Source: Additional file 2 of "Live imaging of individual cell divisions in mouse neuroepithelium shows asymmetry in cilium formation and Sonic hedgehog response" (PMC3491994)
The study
The authors develop ex vivo live imaging of slices of embryonic mouse neural tube, so that individual cells and their progeny can be followed with fluorescent markers, with a view to studying primary cilia and Sonic hedgehog signalling.

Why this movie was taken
Cells in the neuroepithelium are closely packed, so single cells must be labelled to be followed. Embryos carried a tamoxifen-inducible Cre (CAGGCreER) and a dsRed Cre reporter (Z/RED); a tamoxifen injection of the mother at E6.5 switched on dsRed permanently in a small subset of cells and all their progeny. Neural tube was dissected at E8.5, mounted on a glass-bottom dish and filmed by confocal microscopy at 37°C. Red is dsRed, a lineage label filling the cell; the grey background appears to be transmitted light (not stated). The white arrow marks the cell of interest. Single panel; z-stacks were taken every 10 min; the printed clock runs from 0 to about 3 h. Scale bar 5 µm.

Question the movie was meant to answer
Can an individual labelled cell be followed over time in living neuroepithelium, and what does it do?

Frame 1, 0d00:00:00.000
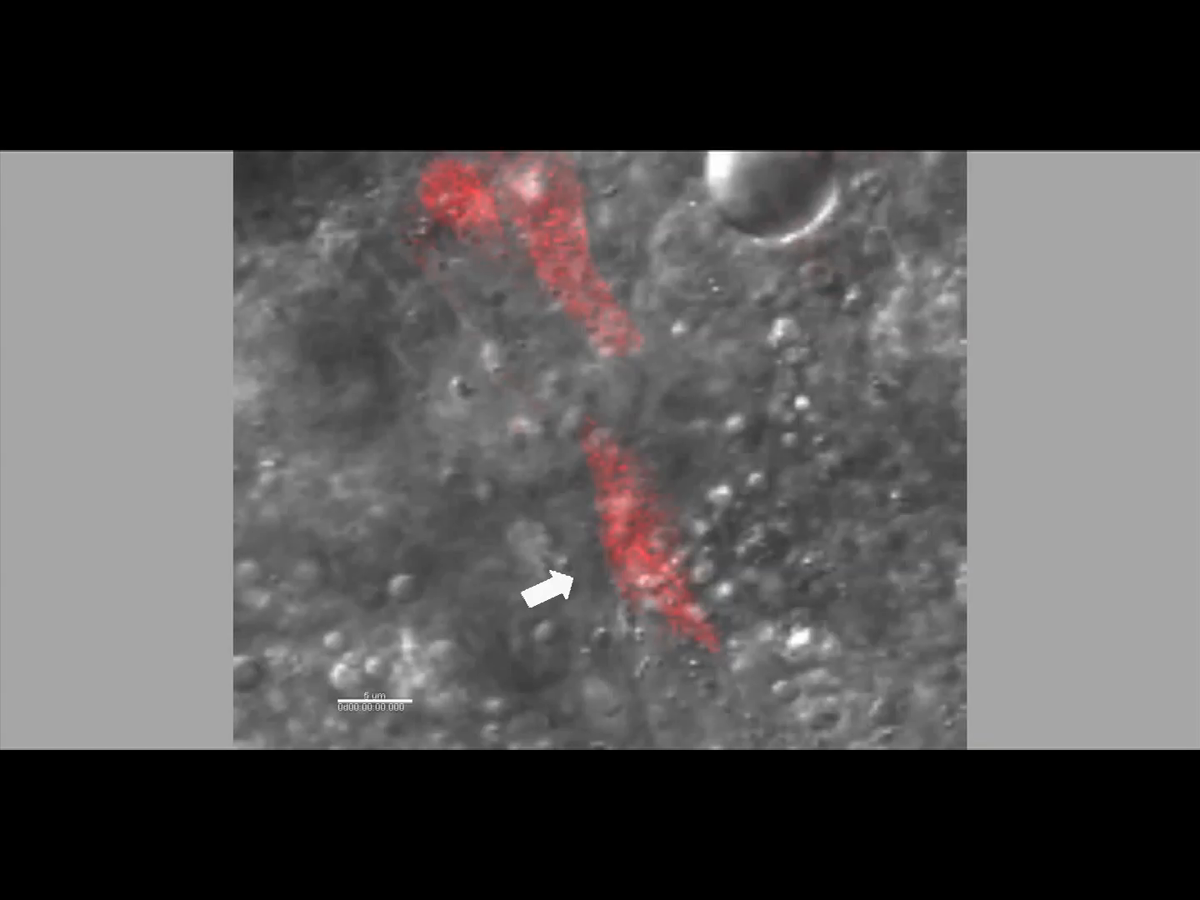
The cells filmed here are neuroepithelial progenitors, the dividing cells that make up the wall of the E8.5 neural tube. Known work shows each one stretching as a thin column from the apical surface at the lumen to the basal lamina, with a primary cilium on the apical side that transduces Sonic hedgehog. Nuclei sit at staggered heights and shuttle with the cell cycle: DNA replication occurs basally, then the nucleus moves apically and the cell rounds up to divide. Because the columns are so tightly packed, their borders are hard to make out in transmitted light. Sparse Cre recombination solves this, since dsRed fills only a few cells and passes to all their descendants, so the film can test whether one cell stays traceable and what it does.

The marked cell is now a spindle about 17 µm long, widest in its middle, where the nucleus probably lies, and tapering at both ends. This elongated, unrounded shape fits interphase. Two other labelled cells lie nearby, one elongated along a similar axis, as expected of columnar neighbours; they could be clonal relatives, but dsRed alone cannot show that. Neither the lumen nor the basal lamina is identifiable, so which end is apical remains open, and dsRed does not report cilia or hedgehog activity.

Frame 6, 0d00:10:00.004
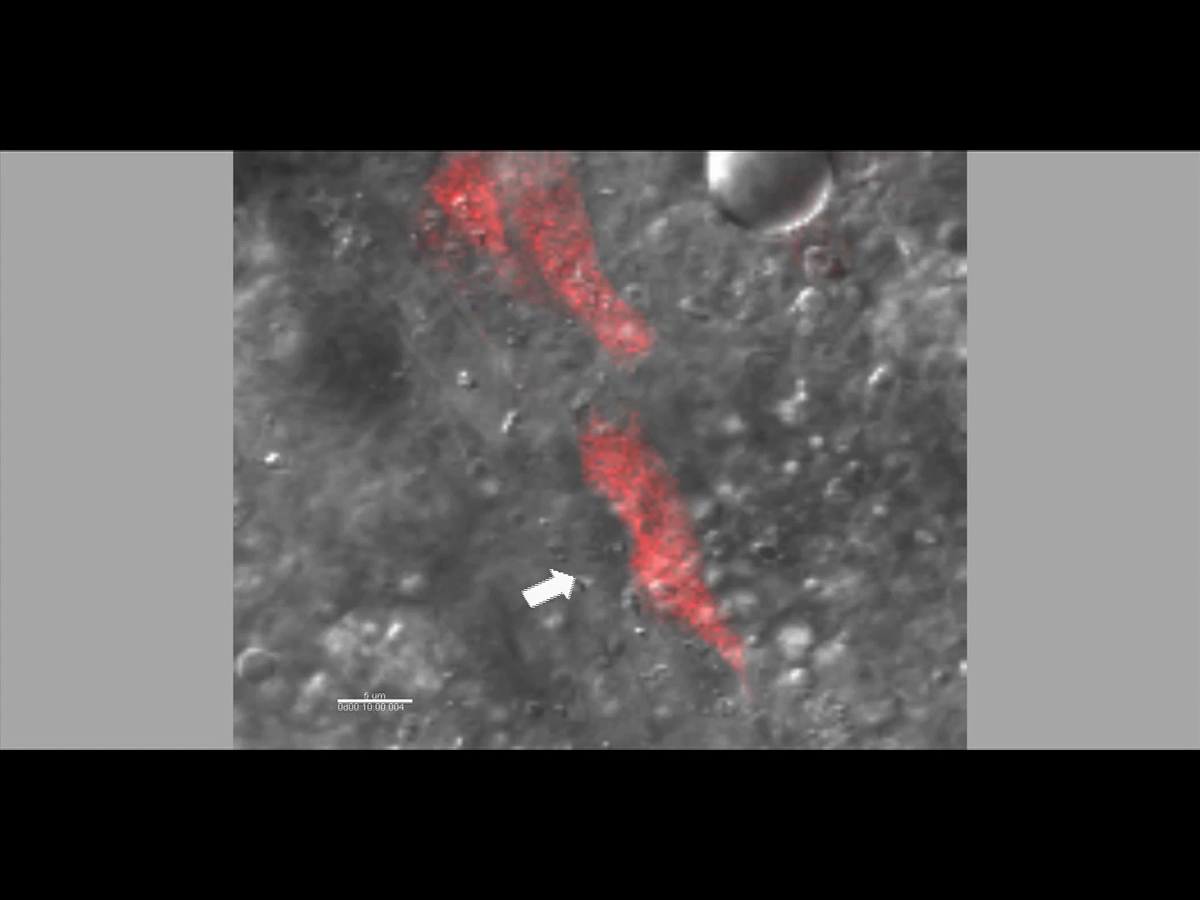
The marked progenitor stays in interphase-like form but its volume is now spread differently along its length. The end facing the labelled neighbour, a narrow tip ten minutes ago, is blunt and about 4 µm wide, while the opposite end runs out into a fine process, bringing the visible cell to roughly 21 µm. This could mean that cytoplasm, perhaps with the nucleus, is shifting toward the blunt end, as in interkinetic nuclear migration; microtubule motors and actomyosin drive such shifts in other neuroepithelia. However, dsRed shows no clear nuclear outline, so I cannot confirm it.

A simpler explanation is at least as likely: the surrounding tissue texture has changed too, so the focal plane has probably shifted and now shows more of a tilted column. The fine process supports a columnar cell extending beyond the visible part, so the earlier 17 µm was probably not its full length. There is no rounding or division yet.

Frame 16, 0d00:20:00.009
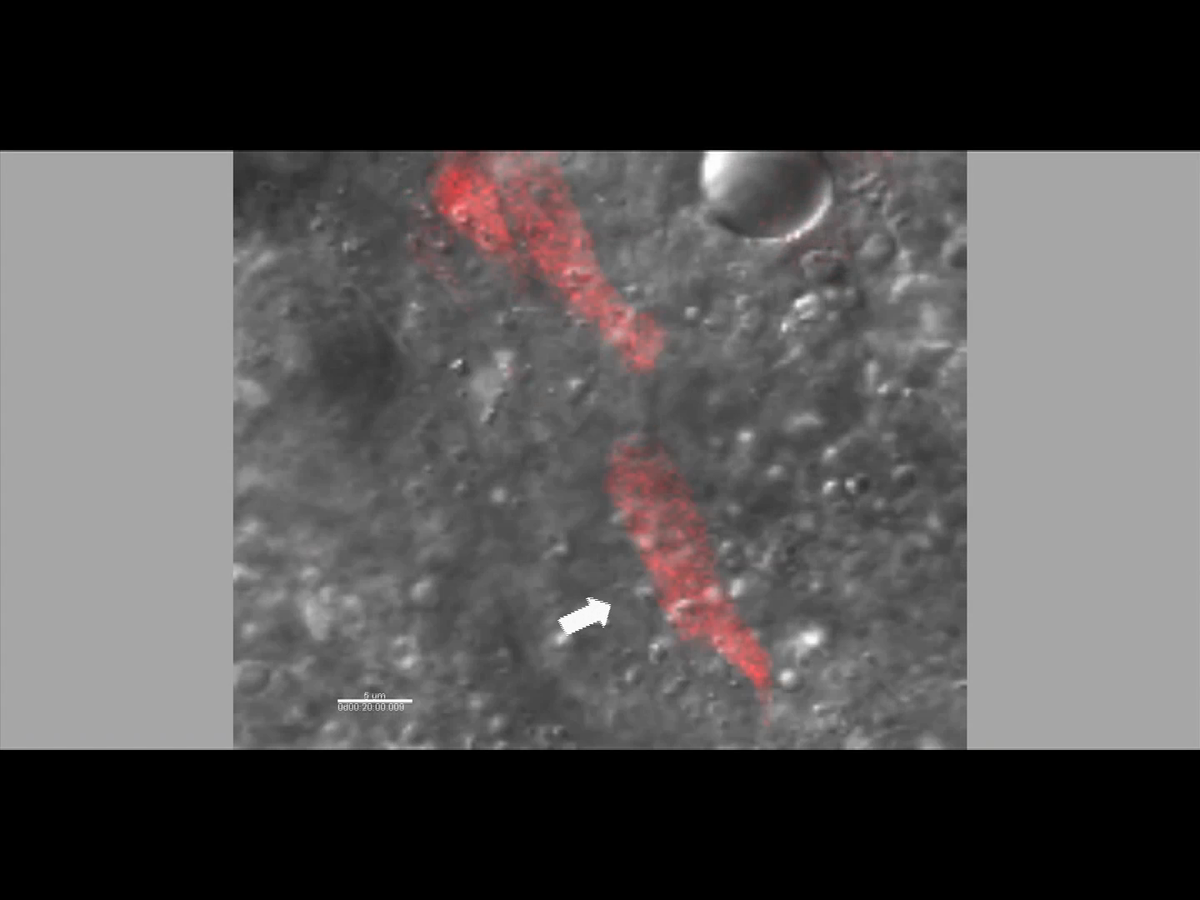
The marked progenitor is still an interphase-like column: blunt toward its labelled neighbour, tapering to a fine process at the other end, and about 21 µm long as before. That the process persists supports a real extension of the cell rather than a passing protrusion. The cell has not shortened or rounded, so there is no sign of mitotic entry.

The whole cell lies about 2 µm farther along its axis and slightly sideways, widening the gap to its neighbour, whose tip moved less. The unlabelled tissue moved only about 0.6 µm the same way, so settling of the tissue explains a small part of this. Because both ends moved together and the cell kept its length, a different optical section through a tilted column is more likely than crawling, though a small real movement of the cell cannot be excluded.

The half nearer the neighbour is now broader, smoother and dimmer in dsRed, while the tapering half stays brighter. The nucleus could lie in that broad part, which would fit the shift suggested earlier, but a partly out-of-focus cell body would look the same, so nuclear migration remains unproven.

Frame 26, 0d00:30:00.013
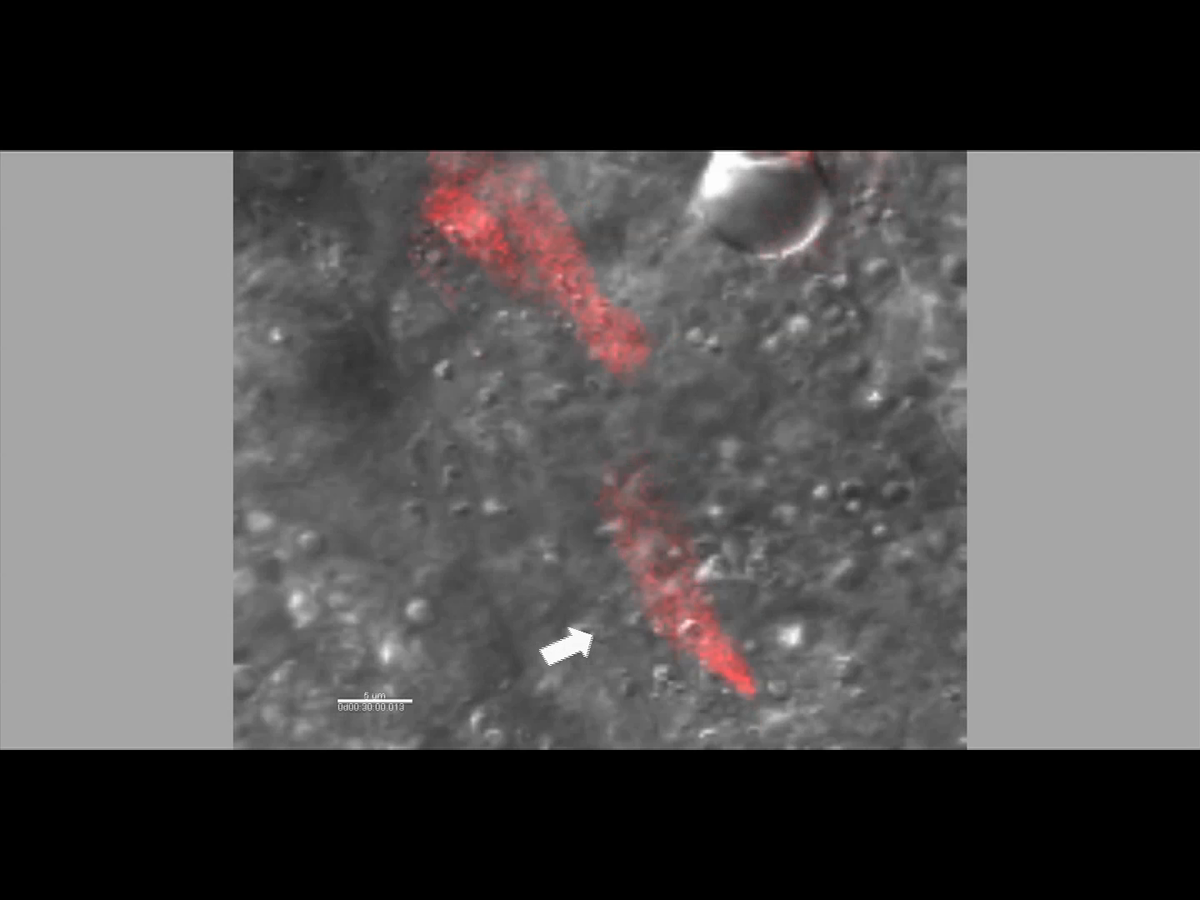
The marked progenitor remains an elongated, interphase-like column, with no rounding or division. It now looks slimmer and shorter, about 18 µm long. The half facing its labelled neighbour has faded to patchy dsRed with an indistinct end, while the opposite end is bright and well defined. A tilted cell would look like this if one half were leaving the imaged depth, and the changed tissue texture supports that. Real narrowing, as cytoplasm moves toward the bright end, could contribute but cannot be separated from this effect.

The fine process beyond the bright end is no longer visible, so it may have retracted or left the plane; my earlier reading of it as a lasting extension is now less secure. The fading also weakens the suggestion that the nucleus lies in the neighbour-facing half.

The neighbour's tip is now blunter and slightly swollen, and both cells are displaced sideways by up to about 1 µm, suggesting mostly shared tissue drift. The cell nevertheless stays traceable through these changes.

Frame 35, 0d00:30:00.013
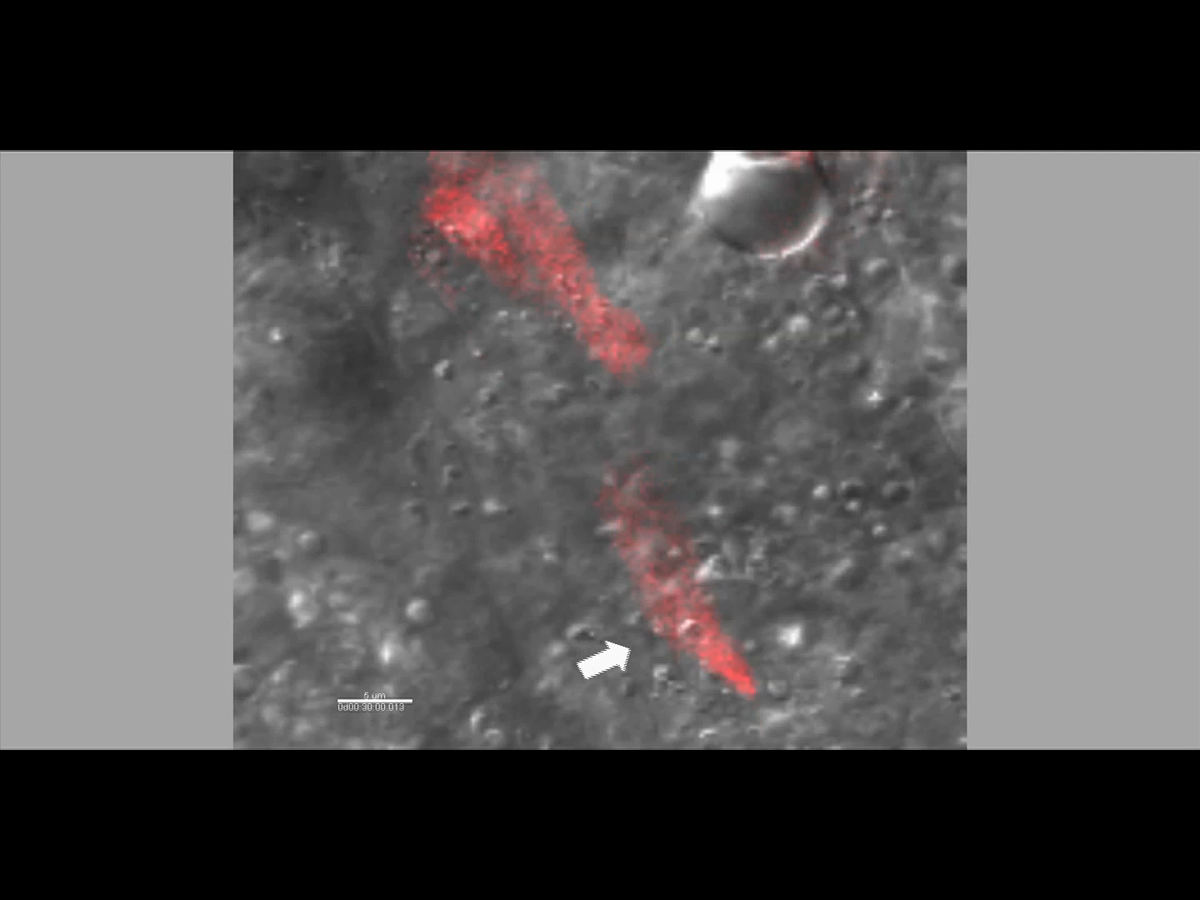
The marked progenitor has not changed, because no biological time has passed: the clock still reads 30 minutes, and the dsRed outline and surrounding tissue are identical. Only the authors' arrow has moved, sliding along the cell toward its bright, tapering end.

This adds no evidence for or against nuclear migration, retraction of the fine process or entry into mitosis, and the cell remains an elongated, interphase-like column. The arrow's new position probably means the authors want attention on the bright end, perhaps because the next change happens there, but that is a guess about their annotation, not an observation of the cell. What the next time point can test is whether dsRed-filled cytoplasm gathers and rounds up at this end, as expected if the cell were preparing to divide, or whether the faded half returns, which would favour a shift in imaged depth.

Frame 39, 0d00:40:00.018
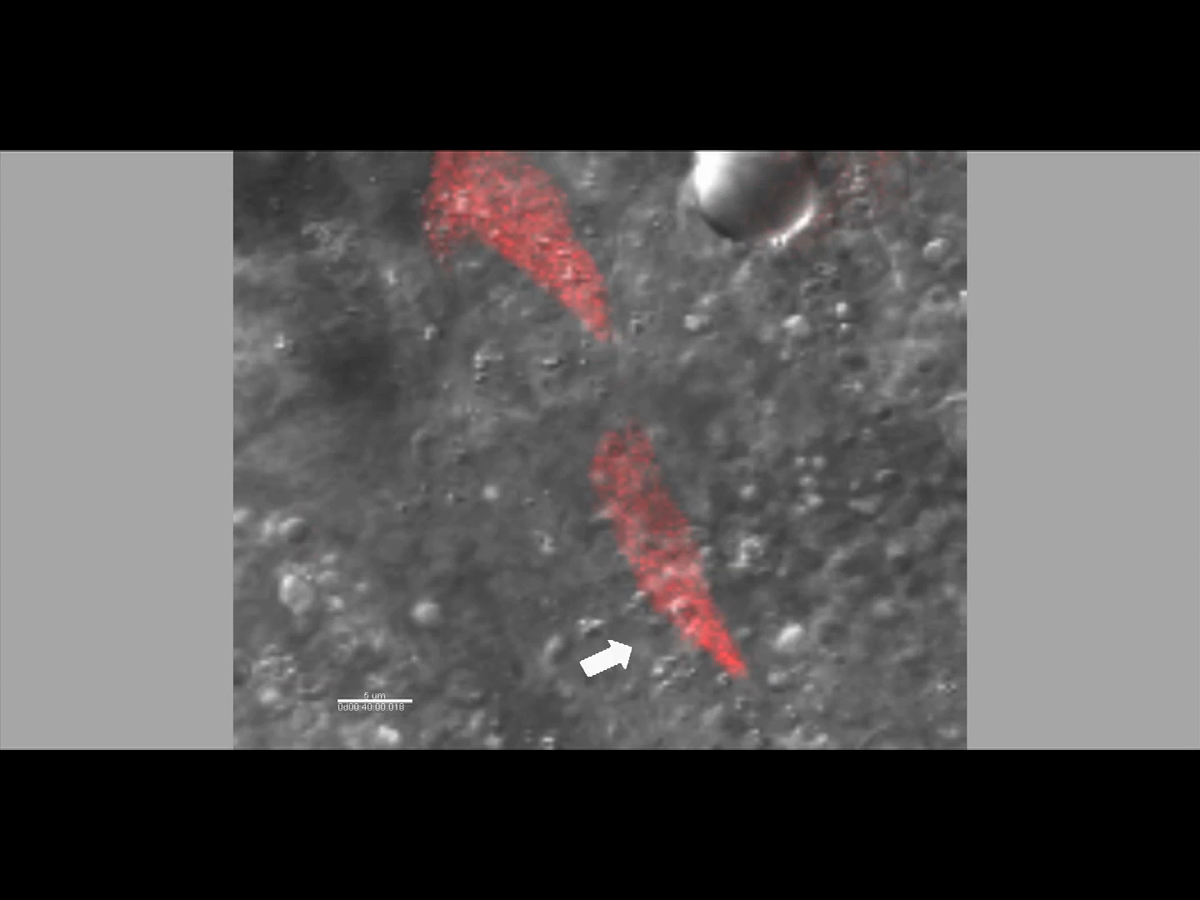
The marked progenitor is still in an interphase-like, elongated form about 18 µm long, and the half facing its labelled neighbour is visible again, with fuller dsRed and a rounded end about 4 µm wide. This is the result expected if that half had partly left the imaged depth ten minutes ago, so the fading then was probably not cytoplasm draining toward the tapering end. Cytoplasm flowing back is possible but less likely, because the neighbour's swollen tip has also become a sharp taper and the surrounding tissue texture has changed again.

The tapering tip lies about 1.5 µm back toward the neighbour, whose own tip shifted the same way. The surrounding tissue moved only about 0.6 µm in that direction, so drift accounts for less than half of this. A new cut through two similarly tilted cells would shift both tips together, and slight retraction cannot be excluded. The fine process has not reappeared. A spot about 1 µm across excludes dsRed near the rounded end; it is too small for a nucleus and may be a vesicle. There is no rounding at either end that would signal mitosis.

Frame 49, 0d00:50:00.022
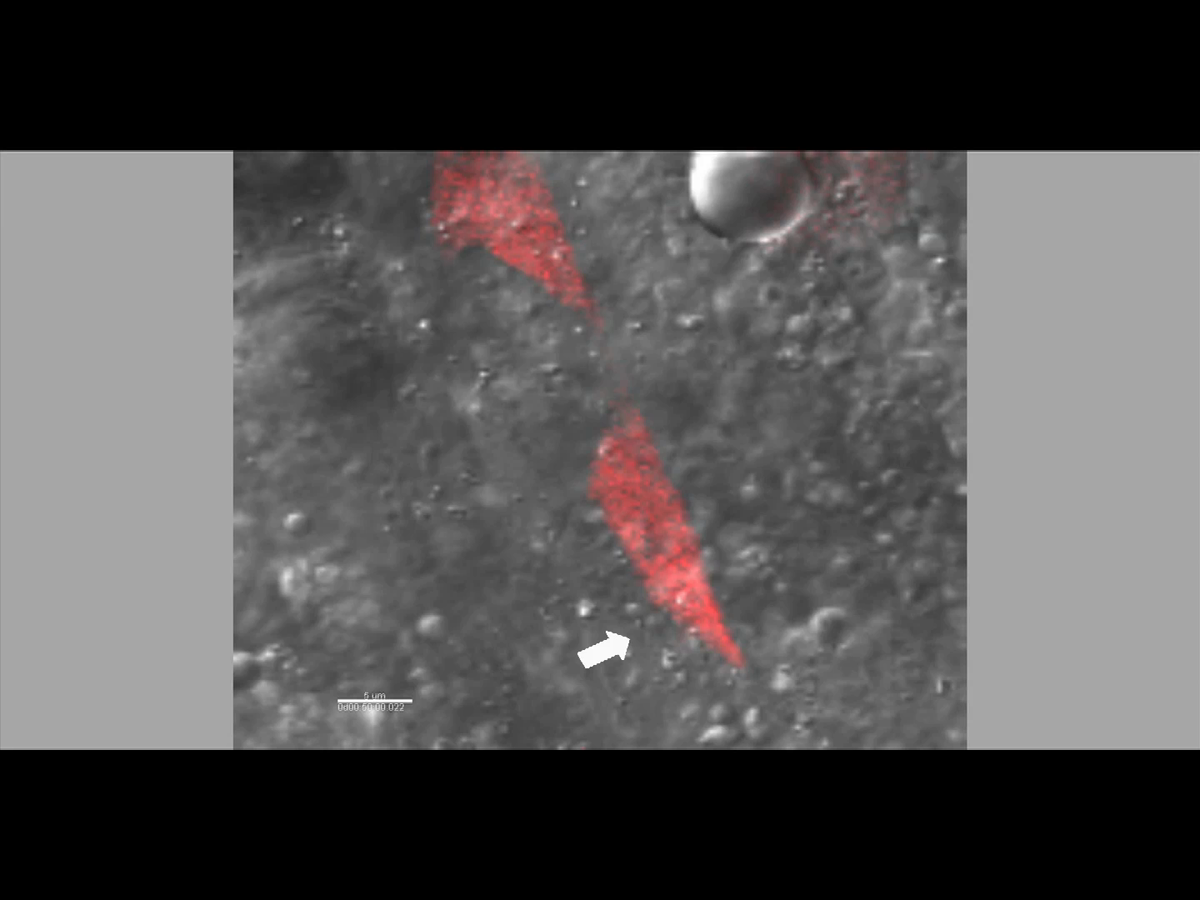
The marked progenitor is still in interphase-like form, but now looks more clearly bipolar. Its neighbour-facing end, blunt ten minutes ago, narrows into a faint dsRed wisp above a body about 5 µm wide, bringing the visible length to roughly 20 µm. The earlier rounded end was therefore probably not the cell's true end.

The neighbour's tip has also thinned into a thread pointing at this wisp, with barely detectable dsRed in the gap. The two could be touching or overlapping processes, sister cells still joined by a thin bridge, or even parts of one elongated cell; dsRed cannot decide.

The marked cell's neighbour-facing half is brighter while the neighbour is dimmer, and the tissue texture has changed, so a shift in imaged depth probably exposed these processes. Real extension or cytoplasm moving into that half remains possible. The opposite tip has barely moved, and neither end has rounded for mitosis.

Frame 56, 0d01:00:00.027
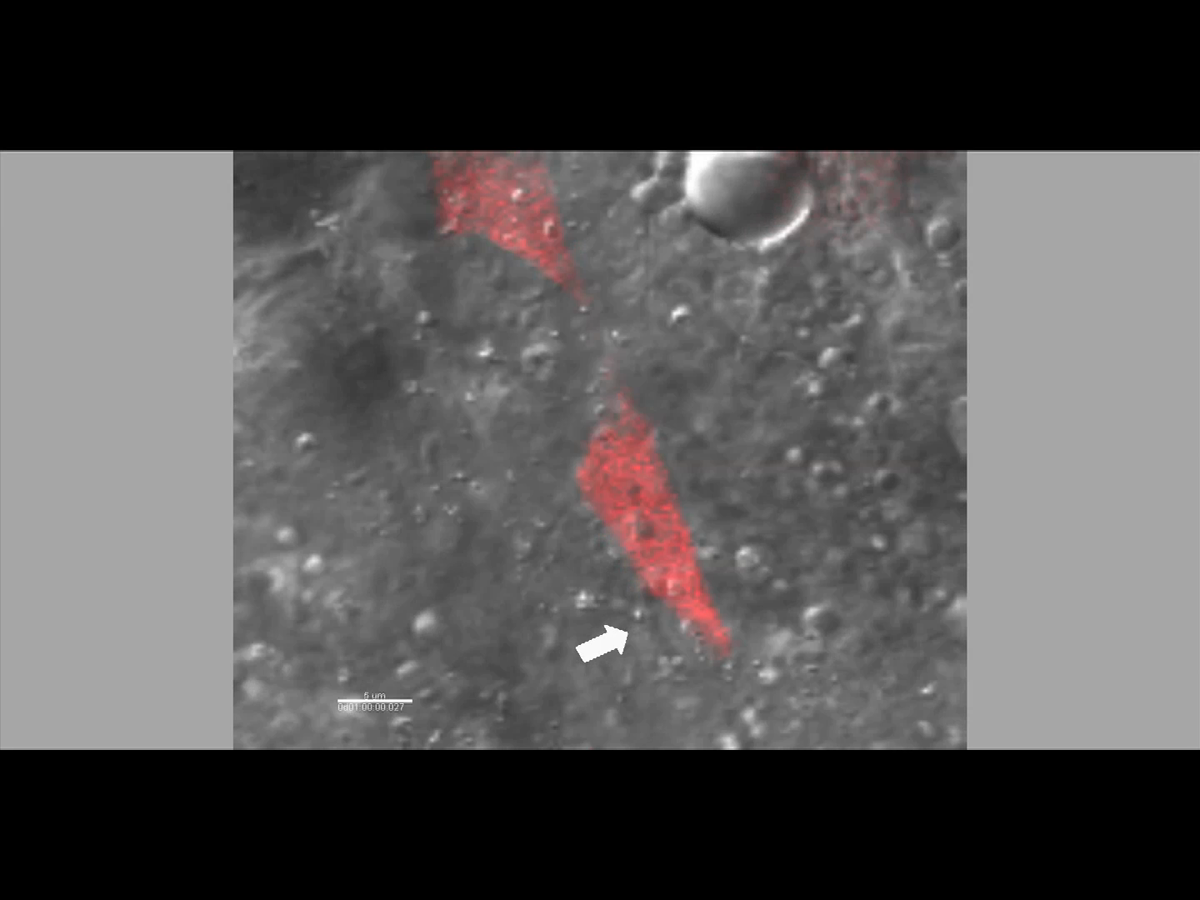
The marked progenitor keeps its bipolar, interphase-like form, about 20 µm long, with no shortening or rounding toward mitosis. Its thin neighbour-facing process has now lasted two time points, which strengthens the case for a real extension of the cell. The neighbour still tapers toward it, but dsRed is no longer detectable across the roughly 4 µm gap, so the suggestion of a bridge or single continuous cell is weaker, though a process out of the imaged depth remains possible.

The body is widest, nearly 6 µm, just below this process, and dsRed is now spread more evenly between its two halves. The nucleus may occupy this wide part, but a better-centred optical section would look the same. Two spots about 1 µm across exclude dsRed in mid-body; they are probably vesicles or vacuoles, not a nucleus.

Both labelled cells lie 1–2 µm away in the same direction, yet the tissue around them is almost still, so drift did not carry them. A slightly different cut through two similarly tilted columns would shift both together and is likelier than active migration.

